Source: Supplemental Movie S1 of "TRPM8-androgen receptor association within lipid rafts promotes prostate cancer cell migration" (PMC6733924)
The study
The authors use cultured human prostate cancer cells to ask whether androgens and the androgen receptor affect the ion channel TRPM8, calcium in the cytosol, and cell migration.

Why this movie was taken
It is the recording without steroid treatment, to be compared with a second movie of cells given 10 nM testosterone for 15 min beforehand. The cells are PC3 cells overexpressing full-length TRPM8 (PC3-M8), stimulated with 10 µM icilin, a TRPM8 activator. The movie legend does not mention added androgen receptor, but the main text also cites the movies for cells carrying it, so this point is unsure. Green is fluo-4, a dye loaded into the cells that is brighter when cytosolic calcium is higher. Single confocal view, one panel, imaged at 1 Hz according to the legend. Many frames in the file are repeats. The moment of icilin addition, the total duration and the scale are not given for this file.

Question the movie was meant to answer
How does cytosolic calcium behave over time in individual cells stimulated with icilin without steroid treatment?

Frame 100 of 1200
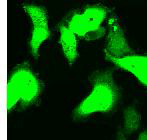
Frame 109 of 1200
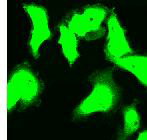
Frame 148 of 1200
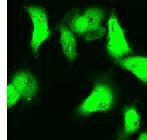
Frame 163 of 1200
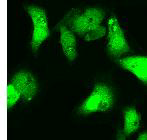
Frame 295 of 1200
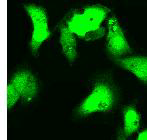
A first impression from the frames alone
Intervals between transients lengthen while jumps stay large and abrupt. Seen: jump intervals grow to about 190 then 260 frames in the cluster, 160, 210, 350 in the spotted cell, 225, 310, 425 in the lower central cell and 185, 220, 265 in the upper left cell. The lower right and lower left inner cells stop jumping after three. Late jumps still saturate the display. Inference: the approach to threshold slows while the regenerative step survives. Established candidates are TRPM8 desensitisation with PIP2 loss, slower store refilling, or net calcium loss from the cell. Falling icilin or phototoxicity could do the same.

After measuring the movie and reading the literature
Calcium spikes spread apart under sustained icilin
In seven prostate cancer cells of one field kept in the cooling compound icilin, large calcium spikes tended to come at longer intervals over about 18 minutes, a slowing the paper already plots for these same cells; its cause was not tested.

What could not be tested comes first. Nothing in these data re-adds icilin, varies light, reads the ER or removes external calcium, so the cause of the slowing is open. The only other movie has no spike train after testosterone. One mechanistic statement, that the climb to threshold slows, was tested by fitting the inter-spike slope and was not supported (rho -0.01).

Cells given icilin first make one near-synchronous, fast calcium response, then spike repetitively, each on its own clock. The spikes tend to spread apart. The last complete interval is the longest in 7 of 7 usable cells, or 6 of 7 if a small event in the spindle cell is counted as a spike. Examples are 144 to 260 frames in the cluster, 190 to 346 in the spotted cell and 186 to 454 in the lower central cell, at about one second per frame. Shuffling within cells gives p = 0.0004, and 0.008 without first intervals. Three trains are not monotonic, two have only two intervals, and all cells share one field. Two cells stop after three spikes, as reported.

'Large and abrupt' needs trimming. Peaks are clipped in the movie; unclipped Fig 2A peaks shrink a little. Final spikes rise in 12-72 frames against 10-12 for the first response. The resting level between spikes falls in 5 of 7 cells, and lower troughs go with longer intervals (rho -0.56), although troughs rise mid-train in three cells. Background and a dim non-spiking cell are steady.

Other fields can be read from printed traces. Last/first interval, first interval dropped, exceeds 1 in 9 of 11 S2 traces without the receptor and 7 of 9 Fig 1 traces; the rest are 0.86-0.99. After 1500 s the trend is weak, and only 4 of 7 traces still lengthen. One Fig 1A trace first shortens for many cycles. Slowing is thus common but neither universal nor simply progressive.

Declining TRPM8-supported drive to a calcium oscillator is the likeliest reading (about 55%). M8-B shows that TRPM8 is needed throughout, and its desensitisation through calcium and PIP2 is established. Store refilling, calcium loss, falling icilin and light remain possible; perfusion and laser dose are unstated in the Methods read.

Fig 2A plots these same cells, headed as carrying the androgen receptor, contrary to the movie legend. The passages read never name the slowing. What is left as new is measurement only, so the finding is real but ordinary.

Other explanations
1. Slower store refilling or net calcium loss without channel desensitisation: fits falling troughs equally; no ER signal. About 20% as main cause, possibly downstream of the same process.
2. Falling free icilin: perfusion is not described in the Methods read. Against as a general cause: trains persist for 1 h and Fig 1A trace 1 holds mostly 199-212 s (227 last) for about 37 min. About 10%.
3. Light damage: S1 at 1 Hz, Fig 1 at 0.5 Hz, power unknown, so dose scaling cannot be tested. About 7%.
4. Chance in short irregular trains: p = 0.0004 in the movie (weaker if the spindle's small event is counted); S2 traces 28 of 38, p = 0.0003, hand-read. About 8%.
5. Display saturation: hides peak size, not timing; unclipped Fig 2A shows the same sequence of spikes.

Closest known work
Nearest: PMC6733924 (source, opened): same cells plotted in Fig 2A; slowing visible, not named in passages read. Left as new: only the interval numbers, the trough correlation and the slope result.
PMC5646906 (opened at passages): HEK293T spike trains under constant agonist, falling peak amplitude read as adaptation, with store refilling and desensitisation named as sources of time-dependence; different stimulus.
PMC7153793 (opened at passages): TRPM8 loses activity in continuous agonist through calcium, PLC and PIP2; no spike trains in the passages read.
PMC4705955 (opened at passages): leukotriene-evoked calcium oscillations run down faster when calcium entry or PIP2 resynthesis is impaired; different receptor and cell.
PMC2917103 (opened at passages): model in which lower base calcium makes spiking slower and more irregular; not TRPM8.
PMC4653679, PMC7202670, PMC4086884, PMC4053414: search entries only, not opened.

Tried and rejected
Inter-spike slope as the correlate of long intervals: none. Silent tails as censored intervals: strengthened the trend but biased by keeping only long tails, so not used. Duplicate-frame test: no exact repeats among every-second decoded frames; timing anchored to Fig 2A. Continued slowing after 1500 s in Fig 1: weak, 22 of 68, p = 0.03, last/first above 1 in 4 of 7 traces and above 1.2 in 1; levelling off is therefore suggested, not shown. Printed traces against slowing: Fig 1 ratios 0.86 and 0.88, S2 ratios 0.96 and 0.99. Fig 1D, Fig 1B trace 3 and S2B traces 2, 5 and 7 were seen but not digitised. Movie S2: no trains to test.

